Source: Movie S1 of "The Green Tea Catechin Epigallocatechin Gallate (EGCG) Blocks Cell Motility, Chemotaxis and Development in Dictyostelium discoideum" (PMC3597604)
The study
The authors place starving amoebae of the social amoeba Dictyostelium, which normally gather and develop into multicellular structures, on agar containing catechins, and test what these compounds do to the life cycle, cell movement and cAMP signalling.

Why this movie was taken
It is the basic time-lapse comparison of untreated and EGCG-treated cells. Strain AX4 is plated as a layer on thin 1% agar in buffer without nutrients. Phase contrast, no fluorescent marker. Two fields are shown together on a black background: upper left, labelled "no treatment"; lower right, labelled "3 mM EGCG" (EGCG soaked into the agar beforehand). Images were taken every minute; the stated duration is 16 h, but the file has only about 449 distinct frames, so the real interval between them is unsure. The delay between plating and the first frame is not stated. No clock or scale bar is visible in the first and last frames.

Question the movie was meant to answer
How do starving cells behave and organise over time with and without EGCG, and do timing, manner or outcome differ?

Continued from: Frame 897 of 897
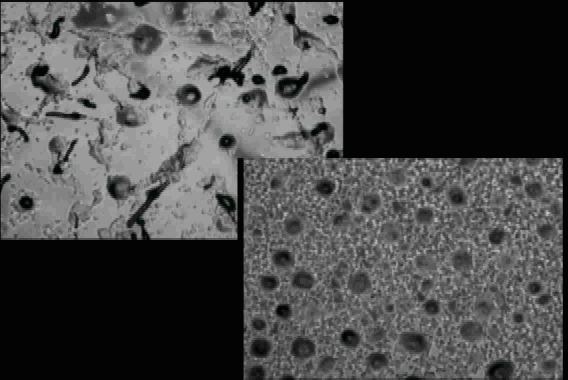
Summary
Starving Dictyostelium cells gather, probably by relaying cAMP and adhering to one another, then build a multicellular body. Hours here assume that 897 frames span 16 h. One minute per distinct frame would halve them, but in other work streaming and mound formation come about 3 h apart, at about 7 and 10 h of starvation [PMC6592521], which fits the longer scale better.

Both populations begin as even layers, and EGCG-treated cells change first (about frame 45, 0.8 h, against about frame 75, 1.3 h). They also make the first lasting aggregate, a ring by frame 189 (3.4 h). Untreated cells form crescents and rings by 277 (4.9 h), then stream (295–343, 5.3–6.1 h), clear the surrounding agar and pack into dark mounds (455, 8.1 h). Fingers rise by 617 (11 h) and become migrating slugs by 703 (12.5 h). At the end slugs move, bunch or round up without a clear stalk or spore head, and cells left at abandoned mound bases form new rings (about 821–897).

EGCG-treated cells make many small foci, about 20 by frame 277 and about 45 by 455. Most keep their sites to the end while loosening and tightening, within a layer that stays dense. No streams, fingers or slugs appear.

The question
The movie answers the question partly: the difference in manner and outcome is clear, but its cause is not. Frames 1–277 show that EGCG blocks neither movement nor initiation. Frames 343–455 show untreated cells streaming and emptying their territories while treated foci, each covering less than half as much agar, recruit few cells. Frames 617–897 show fingers and slugs only without EGCG.

No travelling wave is resolved in this movie. In a companion dark-field recording, untreated cells show strong waves about every 8–9 min, and EGCG-treated cells show almost none. A companion cAMP-sensor recording still shows pulses about every 5 min under EGCG, but they are in step only over short distances, whereas early untreated pulses are in step across most of a 0.8 mm field. EGCG therefore probably shortens the reach of signalling rather than abolishing it. Unknown plating delay, possible density differences and one field per condition weaken the timing comparison and cannot exclude very late development.

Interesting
First, EGCG-treated cells begin gathering earlier yet progress less. EGCG might trigger contact or signalling prematurely, or untreated cells might wait until waves have organised large territories. I am fairly confident of the order, but not of a drug effect. Replicate fields plated together, with a cAMP biosensor and developmental-gene reporters, would test this.

Second, EGCG foci persist for hours at nearly the same sites while their compactness rises and falls. In each interval after frame 277, at least nine in ten remain, far more than chance overlap. The same cells may stay, or cells may exchange with the layer at a fixed site; persistence is clear, exchange is a guess. Sparsely labelled cells tracked through foci, and transfer to EGCG-free agar, would distinguish these and show whether the arrest is reversible.

Third, untreated cells left at old mound bases gather again into rings after the slugs leave. They may be late developers, or cells shed from the slug that return to aggregation. The rings are clear; the source of their cells is less so. Labelling cells by mound and following stage-specific reporters would test this.

Fourth, some small untreated mounds make fingers while larger ones still look round (617–703). Tip formation may depend on local signalling or cell-type proportions more than size. Confidence is moderate, because upright fingers look round from above. Side-view imaging with prestalk reporters would test this.

